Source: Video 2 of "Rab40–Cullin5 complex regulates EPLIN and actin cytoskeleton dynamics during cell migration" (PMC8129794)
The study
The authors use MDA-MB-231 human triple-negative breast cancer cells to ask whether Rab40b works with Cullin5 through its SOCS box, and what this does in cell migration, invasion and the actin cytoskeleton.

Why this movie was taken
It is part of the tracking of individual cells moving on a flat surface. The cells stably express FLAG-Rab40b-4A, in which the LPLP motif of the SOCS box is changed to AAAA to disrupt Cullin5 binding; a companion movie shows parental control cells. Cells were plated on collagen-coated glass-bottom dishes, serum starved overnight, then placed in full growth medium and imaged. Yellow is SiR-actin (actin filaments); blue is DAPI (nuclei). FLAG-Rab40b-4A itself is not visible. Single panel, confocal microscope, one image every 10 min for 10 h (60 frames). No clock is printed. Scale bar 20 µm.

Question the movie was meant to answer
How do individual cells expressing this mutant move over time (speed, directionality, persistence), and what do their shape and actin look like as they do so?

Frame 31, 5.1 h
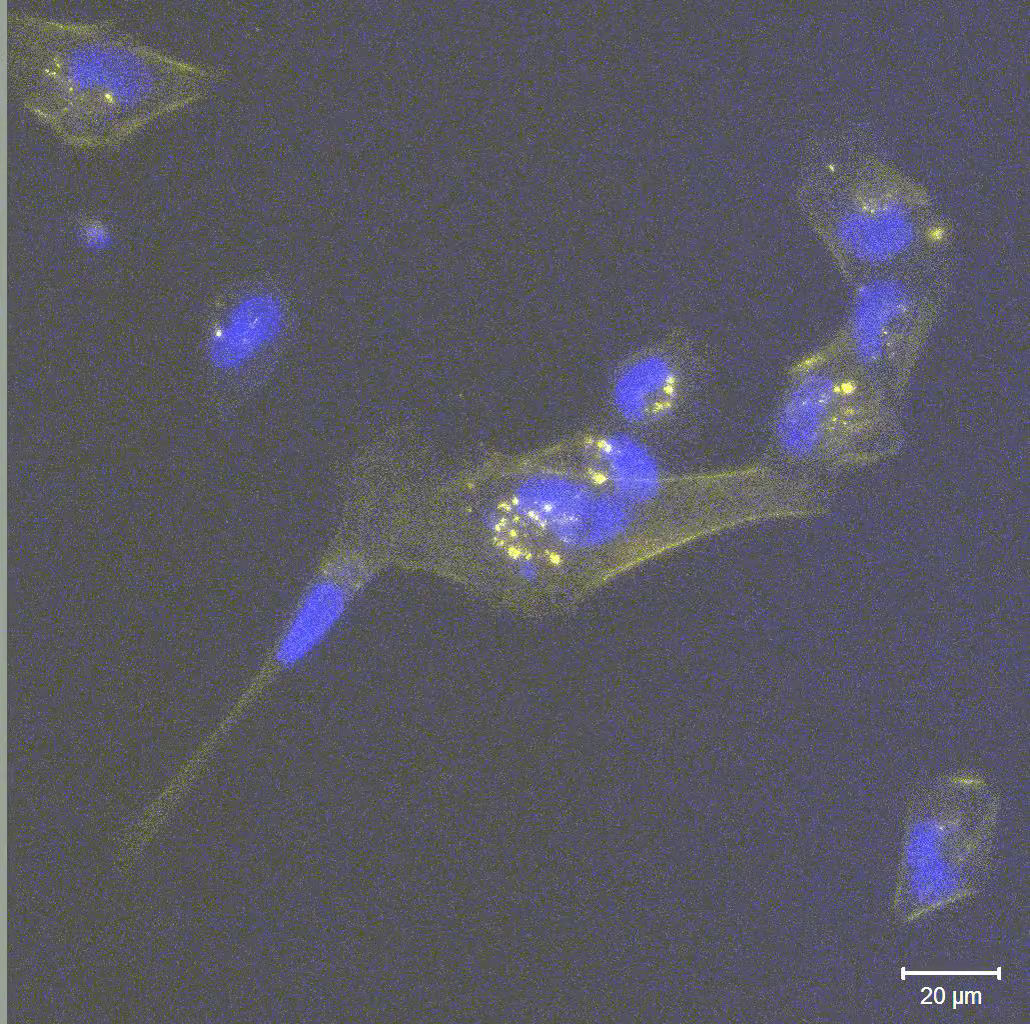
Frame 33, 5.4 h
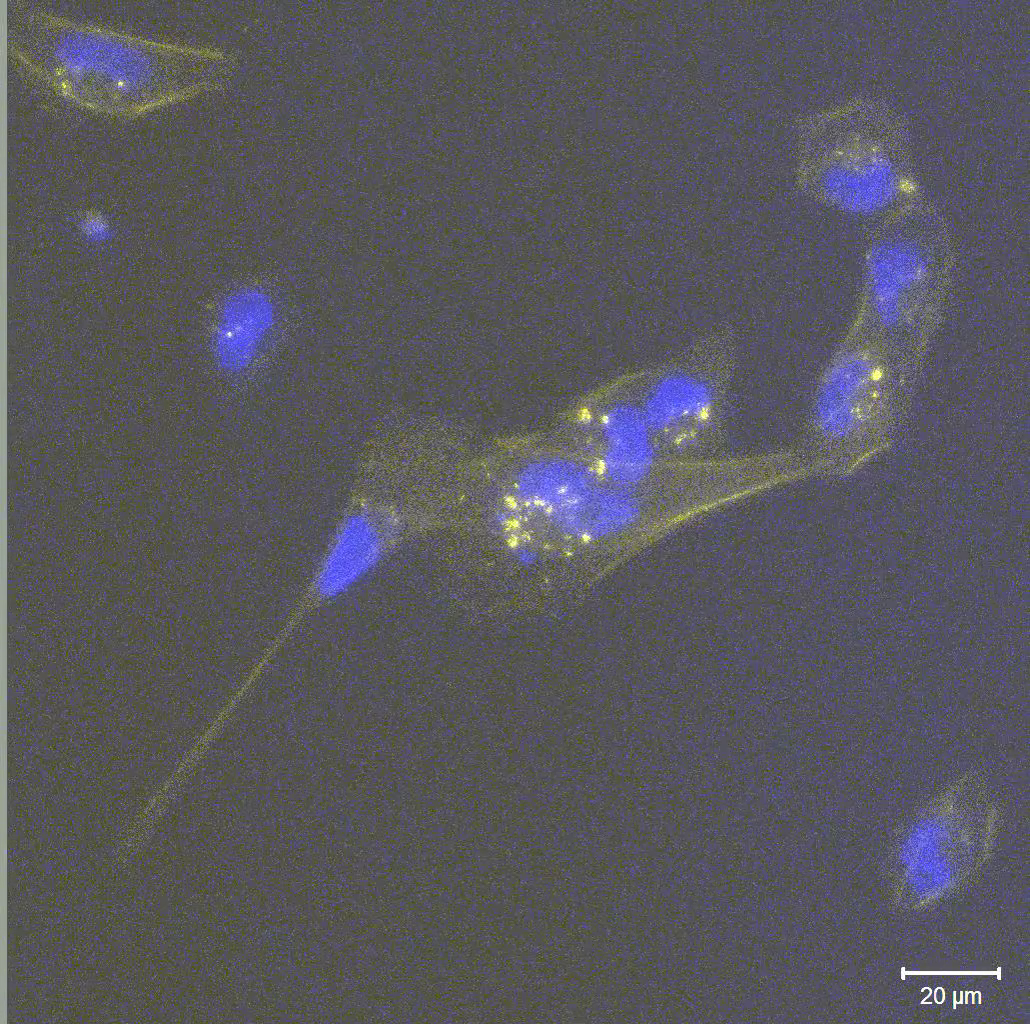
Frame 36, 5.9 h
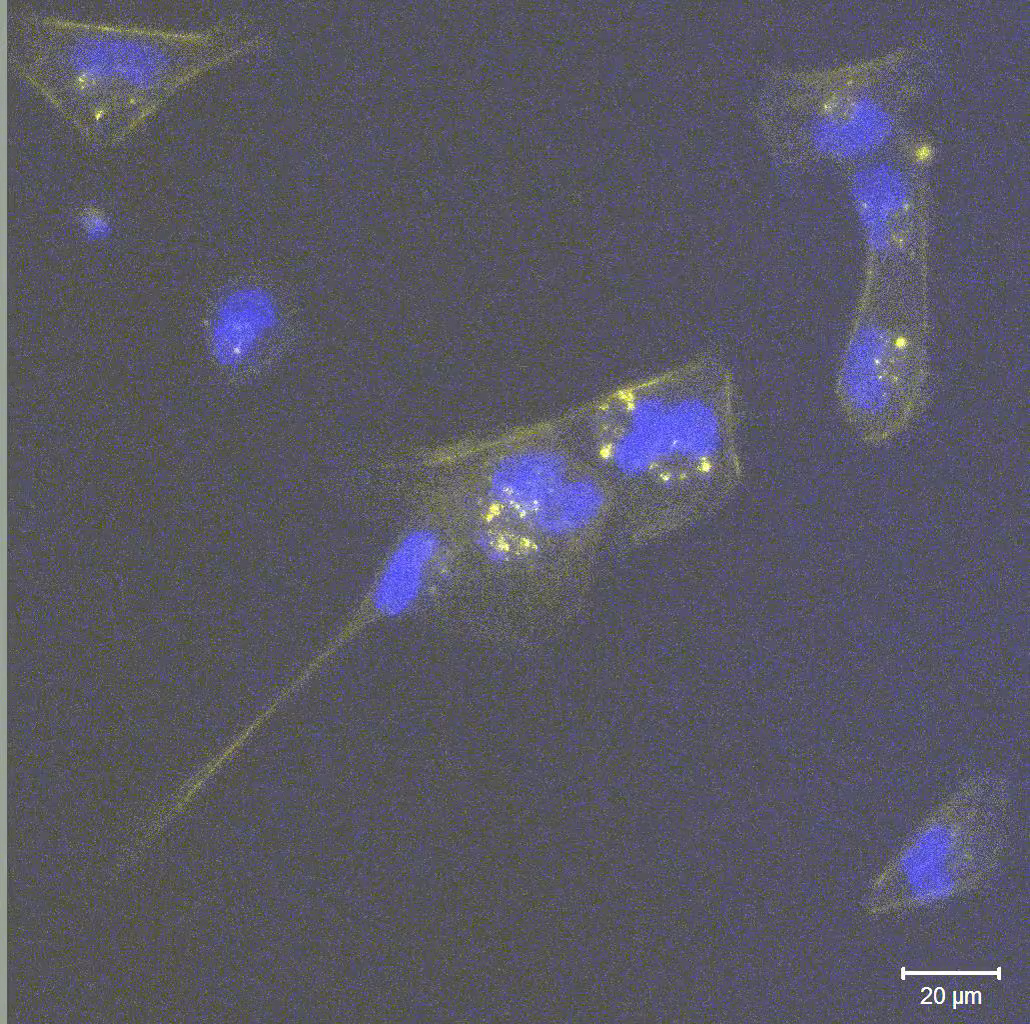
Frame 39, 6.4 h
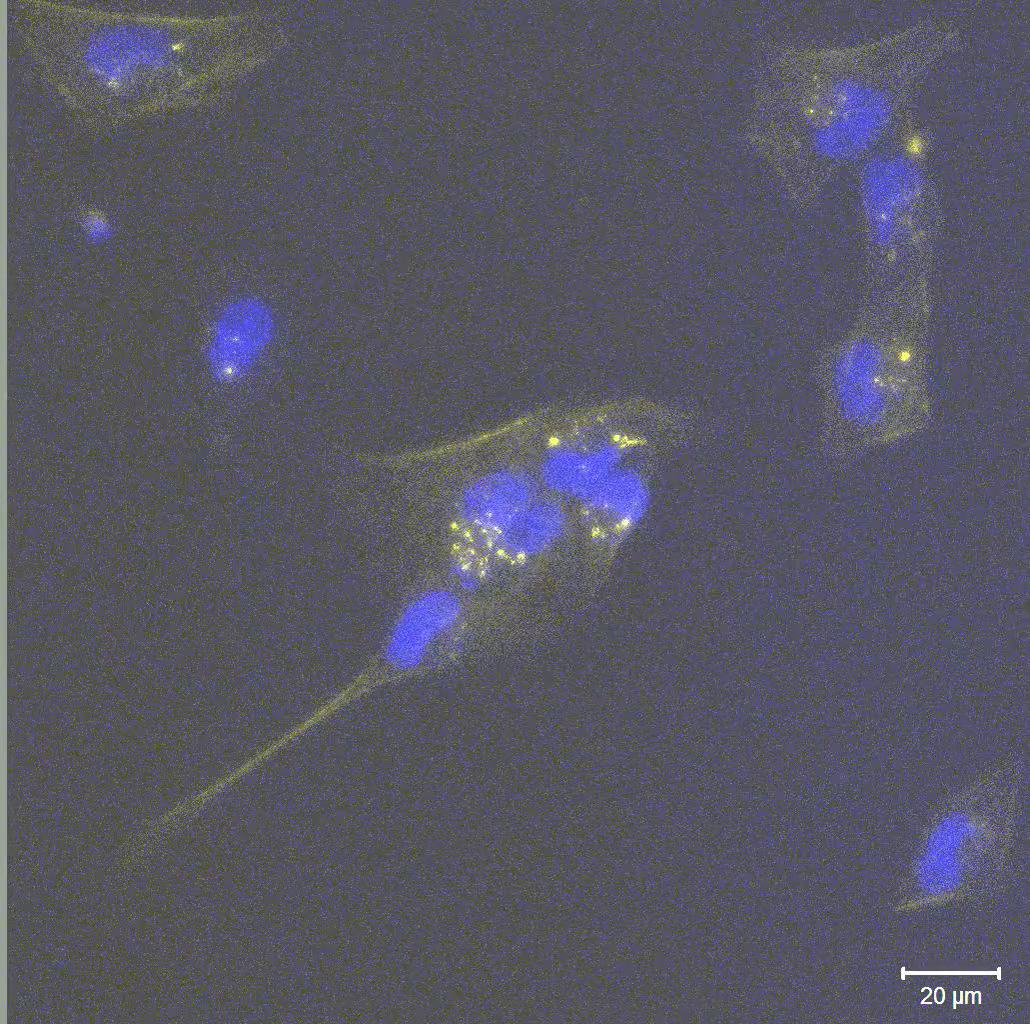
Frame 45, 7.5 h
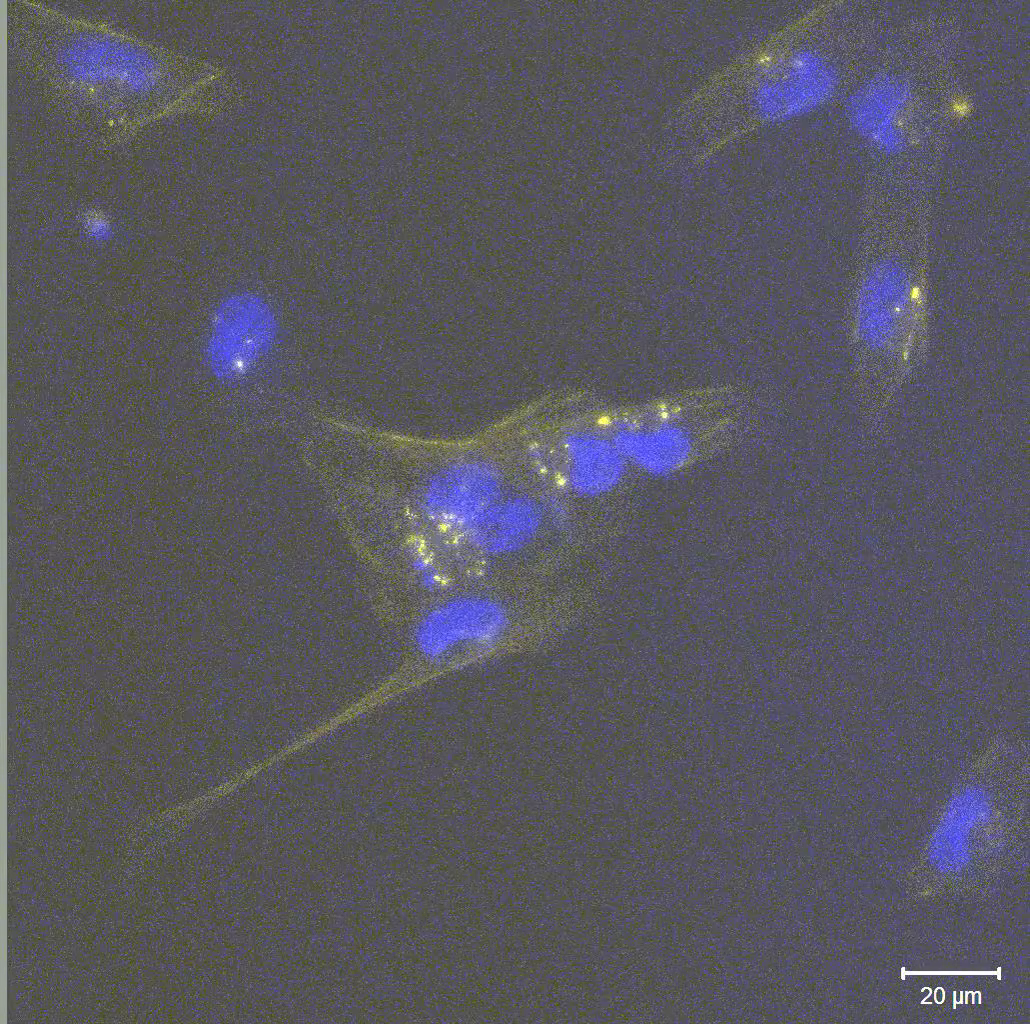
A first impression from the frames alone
The pair appears to rotate and swap places, with perinuclear puncta as identity tags. At 5.6-5.9 h the inner nucleus carries puncta on its upper or cluster side and the arrival carries puncta on its lower or outer side. The nuclei then lie diagonally at 6.4-6.8 h, stacked at 7.1 h and in line at 7.3-7.5 h. The set of puncta that began with the inner cell now seems to accompany the outer nucleus, and the other set the inner one. This suggests roughly a half-turn in about 1.5 h, so the newcomer ended up inside and the resident took the outer front. Rotation of confined cell doublets is known, but it would be notable in weakly cohesive MDA-MB-231 cells on an open surface. The notes call this only a swing into line.

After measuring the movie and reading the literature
Two touching cancer cells swap places by turning
In one pair of touching breast cancer cells, the newcomer and the cell it joined turned about half a circle around each other in two hours and swapped places, a behaviour already published for pairs of this cell line and also seen once in this study's control movie.

This is one event. There is no membrane label and no perturbation, so identity rests on internal puncta and the cause is untested.

A free Rab40b-4A cell reaches a small cluster at about 5.3 h and touches the cell on its upper edge. Their nuclei are then separate, and each has its own set of bright SiR-actin puncta: the resident's on the inner left, the arrival's on the outer lower side. The line joining the two sets turns clockwise by about 150 degrees in two hours, and the sets stay about 9 um or more apart. I repeated the tracking with nine settings, forwards and backwards: 17 of 18 tracks give the half-turn; one backward track lost a set and did not. The turn then stops, with the resident outside and the arrival inside.

The nuclei alone do not settle it. They turn from +38 to about -41 degrees while they can be told apart, then overlap as an X in frames 42-43. There a forward fit swings back (no swap) and a backward fit carries on (swap), with nearly equal likelihood. Nuclear size and brightness are too alike to help. The puncta favour the swap, because otherwise both sets would have to change cells smoothly without meeting. No drift or repeated frames were found.

In the control movie, one colliding pair turns clockwise by about 155 degrees in 100 minutes and exchanges order, so the mutation is not needed. Rotation is not universal here: a fast exchange occurred in 2 of 6 pairs I scored, 1 of 3 in the mutant and 1 of 3 in controls. These pairs were picked by eye, some in larger groups, and cannot test a rate difference.

The source paper reports single-cell speed, displacement and directionality and remarks on clumping and apparent loss of contact inhibition in mutant cells, but not rotation or swapping.

The first reader thought rotation would be notable in MDA-MB-231 cells on an open surface. It is already published: PMC8491951 tracked 57 doublets of this line on an open dish and found that they almost invariably rotate, with a mean period of 305 +/- 371 minutes, by continuous position swapping. The half-turns here imply 3.5 to 3.9 hours, within that broad range. Adhesion plus crawling is the likely cause, by analogy only; steering by the large neighbouring cell is possible. What remains as new is one more example, in a mutant line, with no sign that the mutation matters.

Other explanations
1. Swing into line without exchange: the forward nuclear fit supports it (-36 to +18 deg at f43-44), but both puncta sets would have to change cells while moving smoothly and staying at least about 9 um apart. About 0.06.
2. Puncta circling nuclei that stay still: the nuclear axis itself turns from +38 to about -41 deg before any ambiguity. About 0.02.
3. Turning dragged or steered by the large neighbour or the lower-left arrival, which itself moves round the cluster: not tested; a possible contributor, about 0.2.
4. Effect specific to Rab40b-4A: one parental pair does the same, so the mutant is not needed; a difference in frequency is untested. About 0.03.
5. Drift, splice or display artefact: no support. Below 0.01.

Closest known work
PMC8491951 (opened): nearest. Same cell line on an open two-dimensional dish; 57 doublets, some formed by chance encounter, almost invariably rotate, mean period 305 +/- 371 min, described as continuous position swapping; quadruplets swap too. Different here: 4A cells, actin and puncta labels, a single half-turn at a cluster edge. Left as new: only one more example, in a mutant line, with no sign that the mutation matters.
PMC10259515 (opened): zebrafish hair-cell pairs invert by a maximal 180 deg turn; other tissue and control.
PMC9943890 (abstract only): T84 colonies rotate without confinement.
PMC5161303 (abstract only): modelled collisions, including walking past one another.

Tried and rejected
Nuclear fits alone as proof of identity: rejected, forward and backward disagree at f42-43 and the backward fit fails at f36-38. Nuclear area or brightness as tags: rejected, too alike and badly split in overlap. Puncta tracking at one setting: replaced by 18 tracks, 17 agree and 1 fails. Rotation as a rule for all contacts: rejected, 4 of 6 scored pairs make no fast swap. Need for the mutation: rejected by a control pair. Drift or repeated frames: rejected.

